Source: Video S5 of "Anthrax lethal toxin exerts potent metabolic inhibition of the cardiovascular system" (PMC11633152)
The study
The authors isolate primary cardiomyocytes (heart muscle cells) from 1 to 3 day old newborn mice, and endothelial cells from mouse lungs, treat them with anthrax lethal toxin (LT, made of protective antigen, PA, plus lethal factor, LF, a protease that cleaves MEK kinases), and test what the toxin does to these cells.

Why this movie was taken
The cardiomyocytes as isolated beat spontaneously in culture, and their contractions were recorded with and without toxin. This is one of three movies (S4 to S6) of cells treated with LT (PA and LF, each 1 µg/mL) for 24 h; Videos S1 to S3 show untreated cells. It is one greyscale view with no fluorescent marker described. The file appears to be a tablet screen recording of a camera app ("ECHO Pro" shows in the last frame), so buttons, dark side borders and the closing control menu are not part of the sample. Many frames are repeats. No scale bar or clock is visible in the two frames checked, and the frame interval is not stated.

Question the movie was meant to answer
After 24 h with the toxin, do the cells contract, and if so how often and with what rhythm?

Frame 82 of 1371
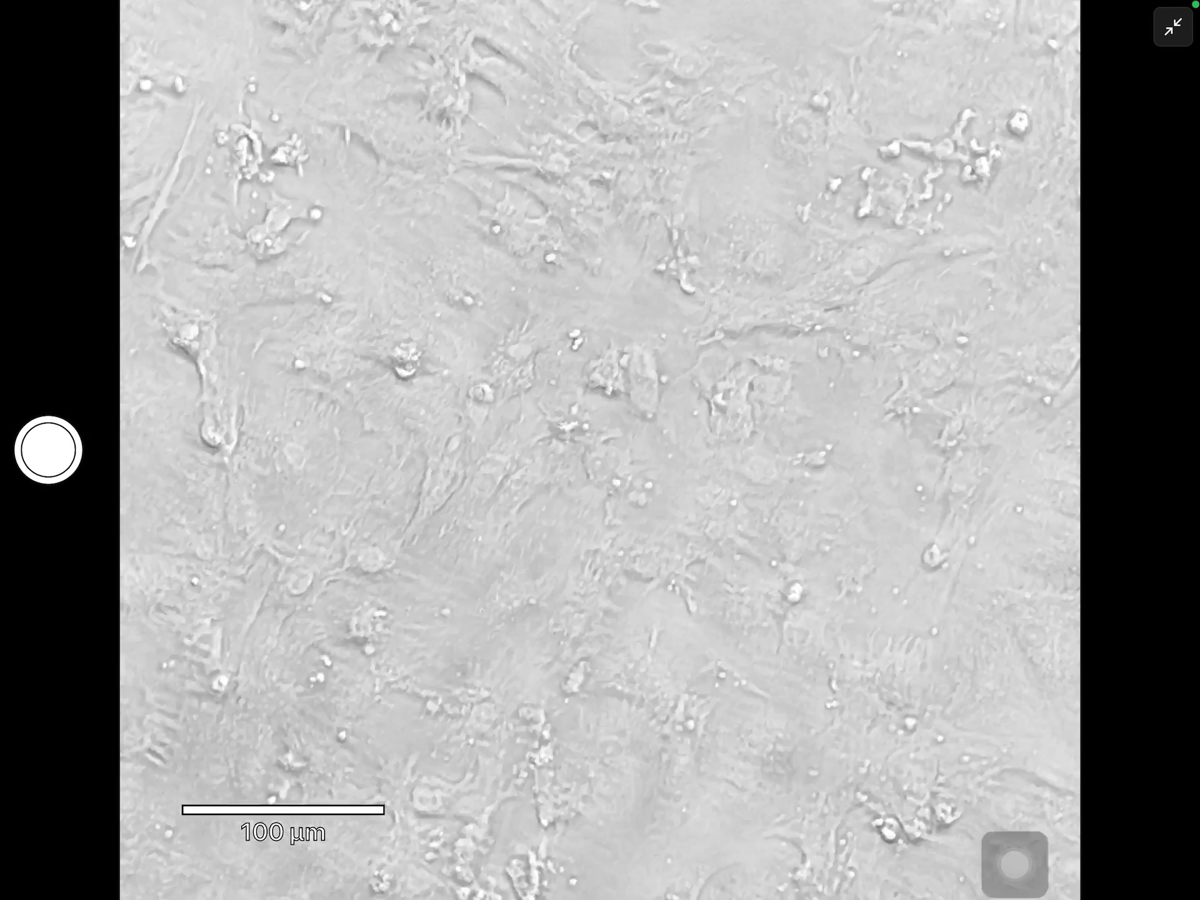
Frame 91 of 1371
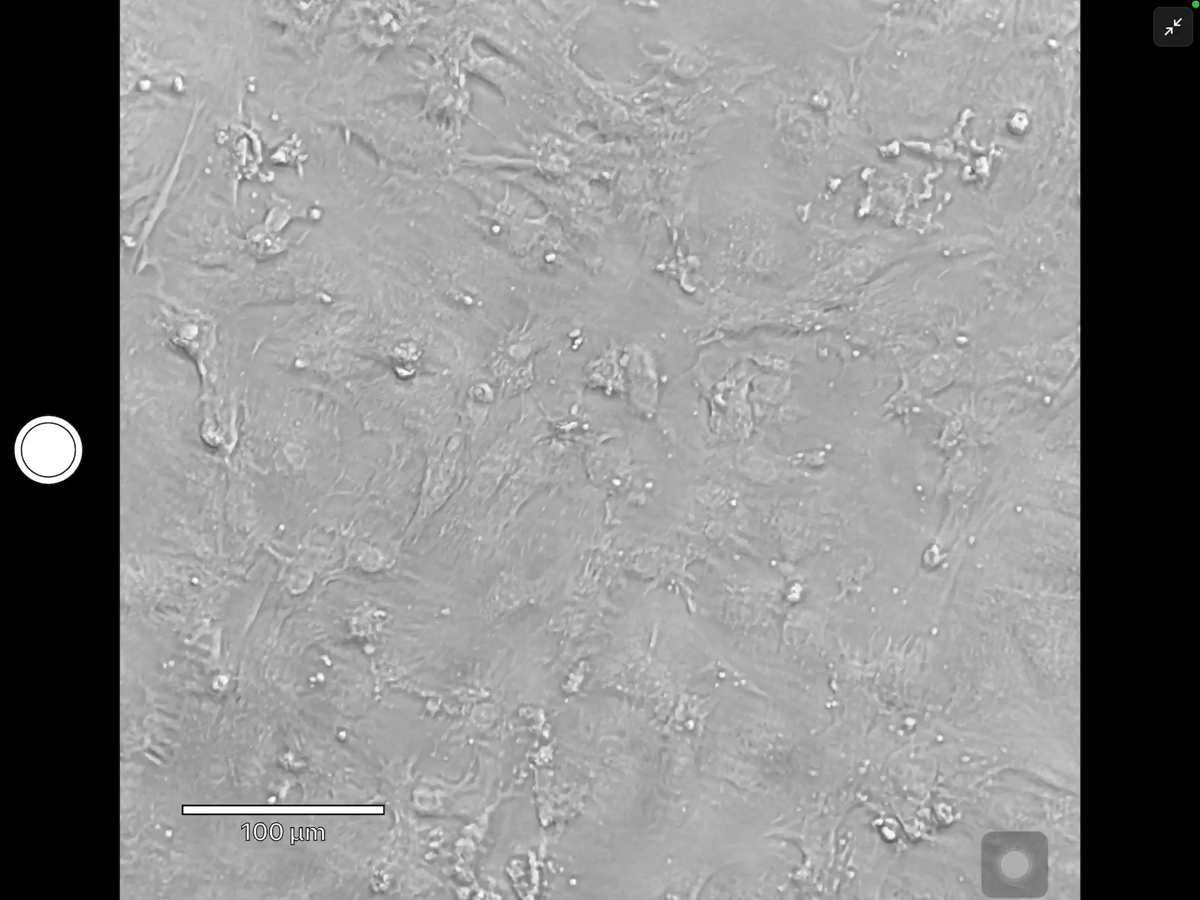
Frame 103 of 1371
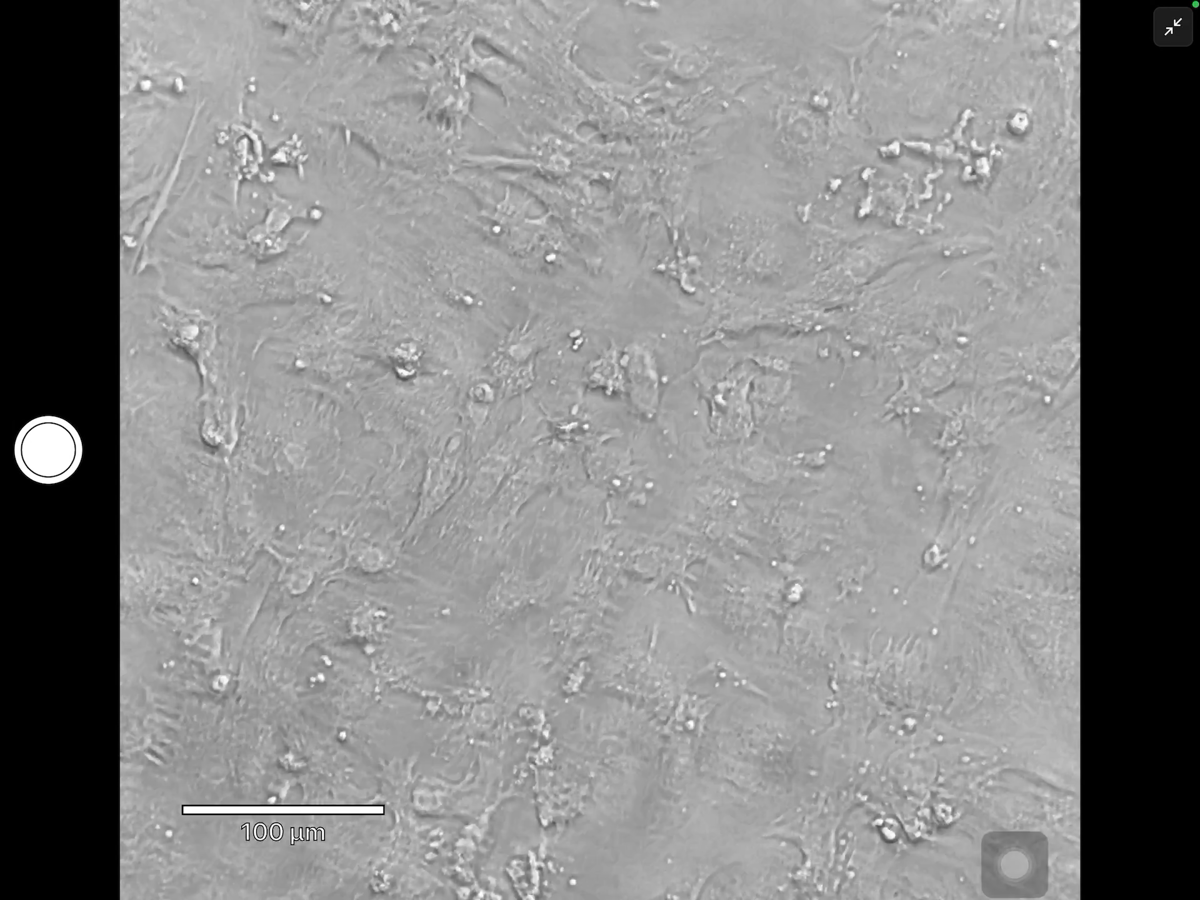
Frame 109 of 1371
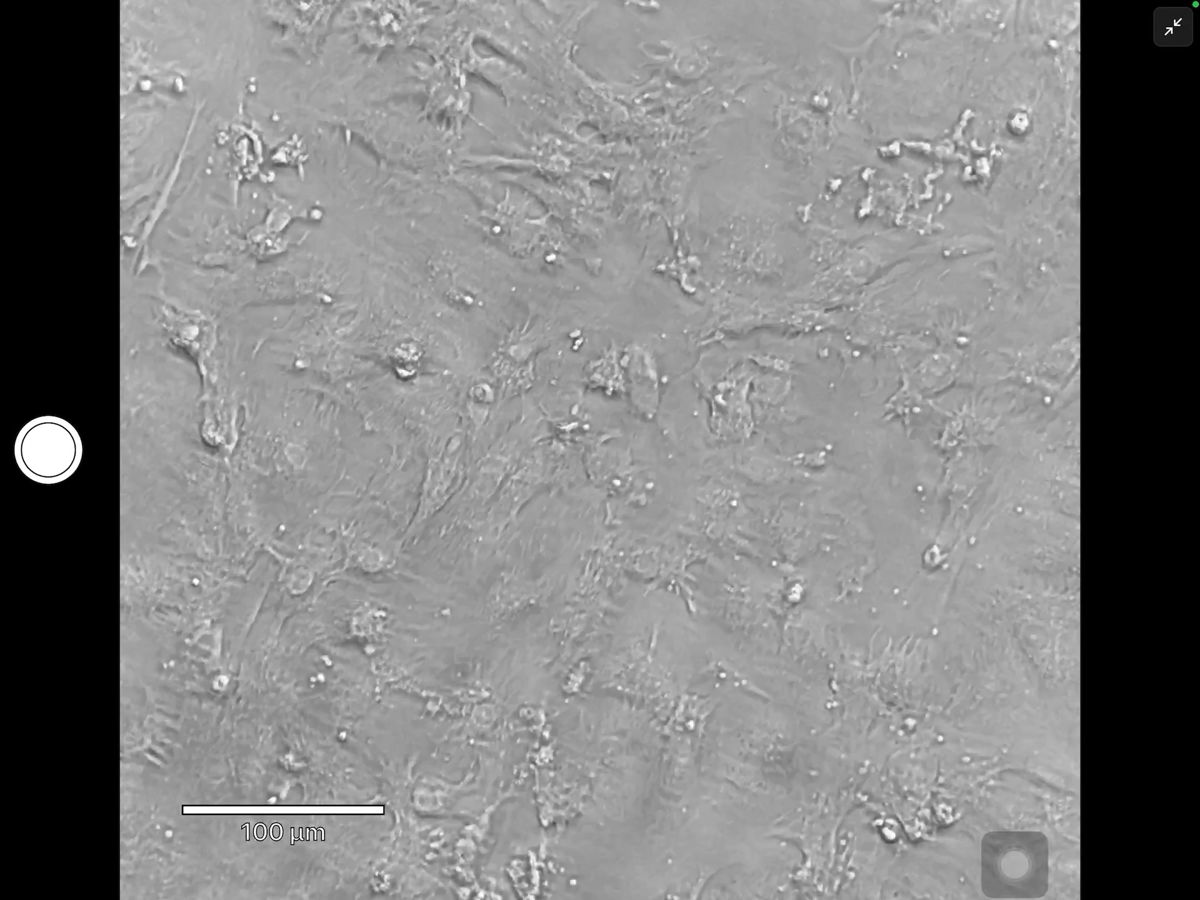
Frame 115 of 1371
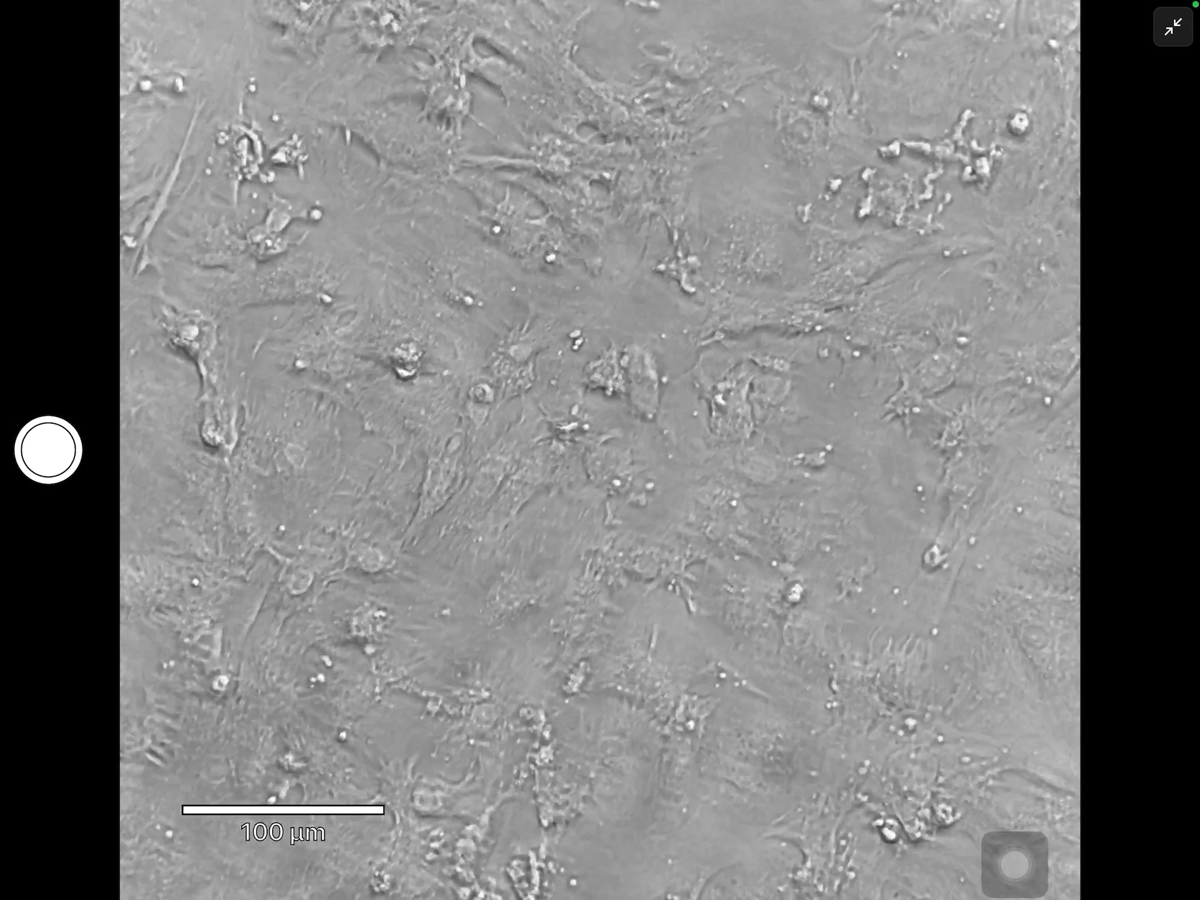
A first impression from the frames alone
The sheet is silent as a whole, then switches abruptly to full-field shared beating. Seen and measured in the notes: no shared beat for about 250 readable frames. Then patches over about a fifth of the field move together within about three frames, near frame 331. Two beats follow, then a pause, then a run that does not stop until near frame 1298. The first shared beat already has normal reach. That argues against cells recoupling gradually and for a missing or subthreshold trigger in a sheet that was already connected. According to the summary, the other two toxin movies also start silent with isolated beats, while the untreated ones beat from almost the first readable view. Inference: the toxin may leave pacemaking intermittent, or light and handling at the start of recording may set off the run. Untreated neonatal mouse cultures can also pause for seconds (PMC9541716), so the cause stays open.

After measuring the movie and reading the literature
Toxin-treated heart cells start silent, then beat steadily
In 3 of 3 recordings of heart cells given anthrax lethal toxin, the sheet lies still for several seconds, gives two early beats across the field, and then beats regularly to the end, while 3 of 3 untreated recordings beat from the first clear view; whether the toxin or the act of recording causes this is untested.

After 24 h of lethal toxin this heart-cell sheet is still at first, then beats as a whole. No shared beat appears until frame 331. Two beats follow, then a gap, then a run from 418 to the end of the readable view. The same sequence of silence, two early beats and a lasting run appears in 3 of 3 toxin movies and 0 of 3 untreated ones. Cause and mechanism are untested: there is no electrical recording, pacing, inactive toxin or long undisturbed recording.

The reader's observation needs two corrections. The run is not seen to stop, because the view ends before the next beat is due. And the silence is probably shorter than its frame count: all three untreated movies show beats stretched about twofold in interval and width at the same point after camera start, which I infer is a recording time-base change. The silence is then about 5.6 s, if late frames are 30 per second. Independent of that, untreated sheets made 10 to 12 beats in the matching window.

The first beat reaches 44% of blocks, against 41% later and 1.5% in silence. A patch test found no excess of full-size local beats during silence in 21 of 42 patches in any toxin movie, while finding 85 to 97% of held-out late beats. Beats under half size and the other patches are not excluded, and small coherent motion remains. The sheet therefore seems connected and able to contract before it starts. In S4 the first beat is only 0.75 of late size, so a gain in force is possible there.

Every toxin movie goes from silence to running, never back, so recording itself may start the run. Two runs begin about 448 frames after the camera flash; this movie's begins at 348. The flash does not show that the lamp came on.

Once running, S4 and S6 beat faster than all three untreated sheets, and this movie slower. The paper describes irregular contraction with decreased frequency, and Fig 2A gives only counts per minute. Silent time may contribute to those counts, but the counting window is not given in the Methods passage read.

Pauses between bursts are known in untreated neonatal cultures, nearest in PMC4452796. An earlier toxin study paced its cells, so could not see failed starts. I call this a new case of a known rhythm. Long undisturbed recordings with inactive toxin, varied light delay, and pacing of silent sheets would separate toxin from recording.

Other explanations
The causes below overlap, so the figures do not sum to 100%.
(a) Recording starts the run (light, camera restart, touch, cooling) in a sheet left quiescent: about 35%. For: 3 of 3 toxin movies go silent to run, none goes back (1 in 8 if order were random); S4 and S6 runs begin 447 and 448 frames after the white flash. Against: main's run begins at 348 and its first beat at 261. The flash is a camera event and does not show that the lamp came on; untreated sheets already beat and cannot test it.
(b) Ordinary pauses or dish variation, not toxin: about 25%. For: pauses over 3 s in untreated neonatal cultures (PMC4452796, PMC9541716). Against: 0 of 3 untreated here, though these are short.
(c) Re-entry or triggered activity: open. For: S4 and S6 runs are fast, 164 and 178/min at the inferred 30/s, above all 3 untreated. Against: main is slow, 86/min, and its intervals lengthen from 18 to 24 frames. Sampling of 2-3 frames cannot resolve a wave path.
(d) Encoding hides real beating: under 3%. No near-duplicate kept frames in the silence; S4's beat at 268 is visible inside the stretched window.
(e) Patches beating apart and then recoupling: under 5%, against checks.

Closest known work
Nearest: PMC4452796 (opened, passages). Untreated neonatal rat monolayers in 30 s videos, pauses over 3 s in 5-24% of samples and 'occasional pauses between bursts of faster beats'. Same kind of rhythm; rat, different substrates, no toxin.
PMC9541716 (opened, passages): murine cultures, an isolated 6.07 s interval; no toxin.
PMC11633152 (source, opened): irregular and slower beating, no silence-to-run sequence.
PMC2954163 (opened, passages): LT depresses contraction of mouse cardiomyocytes, but field-stimulated at 0.5 Hz, so spontaneous starts were not tested.
PMC5797104 (opened, passages): bursting of mechanically driven cells.
PMC21500 (bursting calcium rotors): could not be opened, a lead only.
Left as new: the sequence of silence, full-reach early beats and sustained run in 3 of 3 toxin movies, with in-run rates above untreated in 2 of 3.

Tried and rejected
Frame differencing: dominated by compression noise. Early 'slow beats' in untreated movies as warm-up: rejected, width doubles with interval at the same offset in 3 of 3. Menu animation and frame noise as a clock: no usable result. Fixed delay from camera flash: fits 2 of 3 runs, not main. Alternans or double counting: subharmonic amplitude 1-7%. Local beating in silence: full-size beats not found. Matching Fig 2A to single videos: counting window unknown.

